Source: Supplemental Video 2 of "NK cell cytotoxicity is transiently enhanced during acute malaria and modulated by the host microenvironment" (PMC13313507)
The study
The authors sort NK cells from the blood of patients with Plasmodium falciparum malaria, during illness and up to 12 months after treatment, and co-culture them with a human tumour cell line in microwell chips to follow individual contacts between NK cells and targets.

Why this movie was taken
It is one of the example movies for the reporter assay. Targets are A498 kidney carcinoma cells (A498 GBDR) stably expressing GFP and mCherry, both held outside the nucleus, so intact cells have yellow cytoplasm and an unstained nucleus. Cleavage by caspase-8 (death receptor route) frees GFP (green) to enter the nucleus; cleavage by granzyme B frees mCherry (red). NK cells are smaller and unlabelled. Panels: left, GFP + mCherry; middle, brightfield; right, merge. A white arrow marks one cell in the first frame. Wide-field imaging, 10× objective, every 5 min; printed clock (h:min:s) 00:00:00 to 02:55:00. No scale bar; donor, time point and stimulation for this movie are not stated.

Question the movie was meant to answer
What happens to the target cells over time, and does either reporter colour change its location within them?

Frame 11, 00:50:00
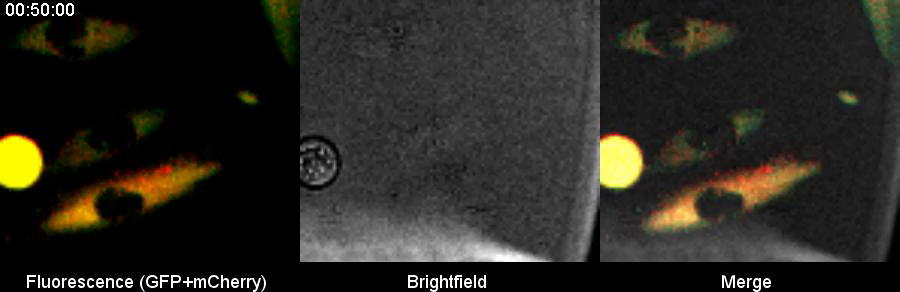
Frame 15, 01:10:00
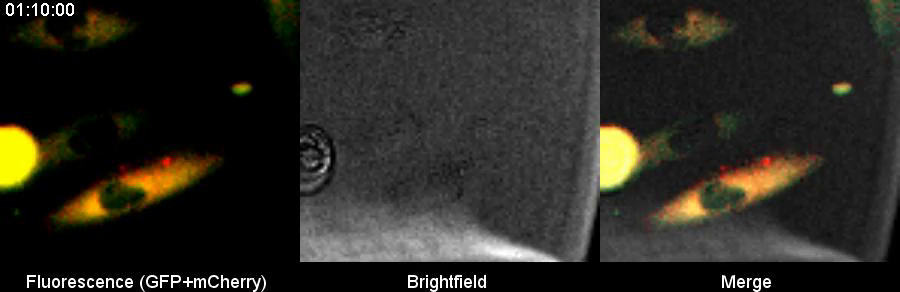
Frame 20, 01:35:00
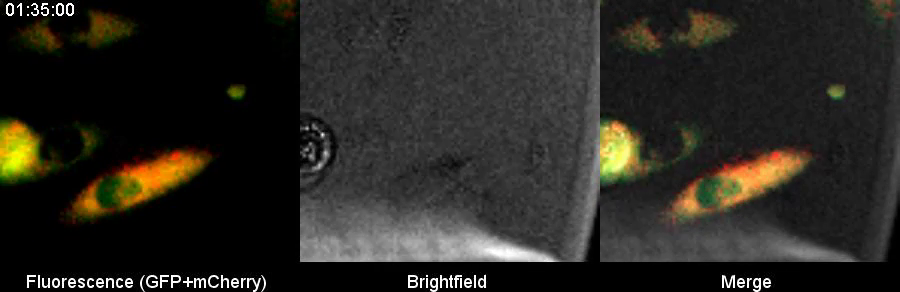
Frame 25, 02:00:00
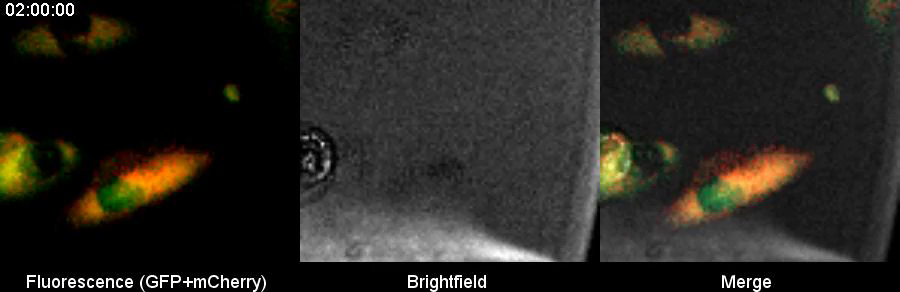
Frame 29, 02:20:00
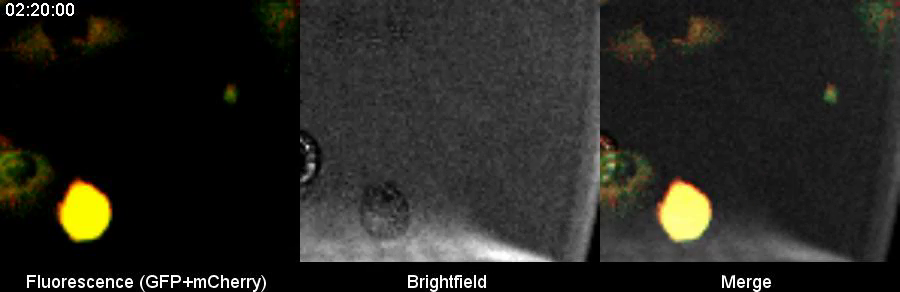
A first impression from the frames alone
GFP enters the nucleus for over an hour without mCherry while the cell stays spread, so the target receives a death receptor signal with no detectable granzyme B hit. Seen: the nucleus is nearly black at 00:55, faintly GFP-positive from about 01:00, and near the cytoplasmic GFP level by 02:15, while mCherry does not accumulate. The nuclear-end cytoplasm shifts from balanced to mCherry-dominated over the same period, as expected if GFP moves from cytoplasm to nucleus. Established for this reporter: caspase-8 frees GFP and granzyme B frees mCherry. Inference: the killing uses the death receptor route alone, or granzyme B stays below detection. The matching cytoplasmic GFP loss is an internal control that the notes did not use.

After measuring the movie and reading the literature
Slow green-only death signal before target cell collapse
In one tumour cell, the green (caspase-8) reporter slowly fills the nucleus over 65 to 75 minutes while the red (granzyme B) reporter shows no lasting rise, and then the cell abruptly rounds up; this is the very cell the paper presents as its example of death-ligand killing.

First, what is missing: the movie is one killing event (n = 1) without raw channels, blockade, caspase-8-deficient targets or NK-free wells. The cause is therefore inferred; the colour change is seen.

The arrowed kidney carcinoma cell behaves as the first reader says. Its nucleus is dark in both colours at 00:45-00:55. Green appears at 01:00-01:10, matches the mean cytoplasmic level at 01:55 and exceeds it at 02:15, whichever of three nuclear radii is used. Red in the same place rises briefly to at most 0.24 of the cytoplasmic level, falls to 0.07 when green is 1.04, and ends at 0.18. The cell stays a shortening spindle until 02:15 and is a bright sphere at 02:20. Whole-cell green-to-red ratio stays at 0.57-0.65 while the nuclear ratio nearly doubles, so green protein moves between compartments; bleaching or gain would not do this. A neighbour's nucleus stays dark in the same frames, apart from a reversible haze beside a bright round cell.

Two parts went against the first reader. The cytoplasmic 'internal control' has the right direction but no matching size: the whole cytoplasm changes by about 8%, bright pixels of the far arm do not fall, and red is clipped there. And red was displayed brighter than green from the start.

The sister movies behave as labelled. In the granzyme B example, 2 of 2 attacked cells gain nuclear red within 5-10 min and are round by 15 min; green also rises somewhat. In the contact example, the sampled nucleus shows no progressive gain over 140 min.

The death receptor reading rests on published specificity of the reporters in HeLa: death ligand cuts the green one and virtually spares the red one, and receptor knock-down abolishes green cleavage by NK cells (PMC6092488). Slow caspase-8 activation by NK cells against switch-like granzyme B is also published (PMC5216932). 'No lasting granzyme B signal detected in this cell' is fair. 'Death receptor route alone' is not tested, and no NK contact can be resolved.

Nothing here is new. The movie is titled death ligand-mediated killing, the same cell is Supplemental Figure 3C, and slower caspase-8 times are plotted in Figure 2I and Supplemental Figure 4G. A small by-product, by eye: the '135 min' panel matches the movie's 02:20 frame, so figure labels appear 5 min early. Real, ordinary, already in the paper.

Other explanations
(1) Mixed attack with minor granzyme B cleavage under the haze: about 8%. For: core red 15-33 at f15-20; the authors have a 'Double' class. Against: red falls to 8 by f24 while green holds, whereas freed mCherry should stay; frame 1 has similar red (26) before any signal. (2) Another caspase cutting the ELQTD site, or spontaneous death without an NK cell: about 5%. For: no resolvable stable contact; 'Spontaneous' is a class in the paper; no NK-free control. Against: the reporter signal starts over an hour before rounding, and the published CD95-dependence. (3) Artefact (focus, haze, bleaching, scaling, repeated frames): under 2% for the lasting green entry. Total G/R constant, result stable over three radii, frame differences never zero, neighbour nucleus dark. Haze can tint a nucleus green near a bright round cell (f26-28 neighbour), but it is reversible and the arrowed cell's signal is not. (4) Nuclear leak: would admit both colours; at f24 green is 1.04 and red 0.07 of cytoplasm.

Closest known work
Nearest: PMC13313507 (source, opened): same cell, same reading. PMC6092488, Liesche 2018 (opened, passages): same ELQTD-GFP and VGPD-mCherry reporters; CD95L gives green cleavage with virtually no red; differs in HeLa targets and soluble ligand or NK92-C1 cells. PMC5216932 (opened, passages): primary NK cells kill U-2 OS slowly through FasL with gradual caspase-8 activation, versus switch-like granzyme B; differs in target and FRET reporter. Prager 2019 J Exp Med: known only from its title as cited in PMC9388638 (neither opened; PMC6719417, tried from memory as its id, was not available). Left as new: only the per-frame intensity trace of this one cell.

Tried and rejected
First two segmentations misplaced the outline or nucleus and were discarded; a check uses hand-seeded nuclear positions checked on overlays. Mass balance of nuclear gain against cytoplasmic loss: tried, not achieved, because summed display intensity grows as the cell contracts and red clips. Upper-left neighbour box and the 'top' cell point in Video 1 (probably not on a nucleus): uninformative. Video 3 tracking fails at frame 27. NK contact in brightfield: inconclusive.

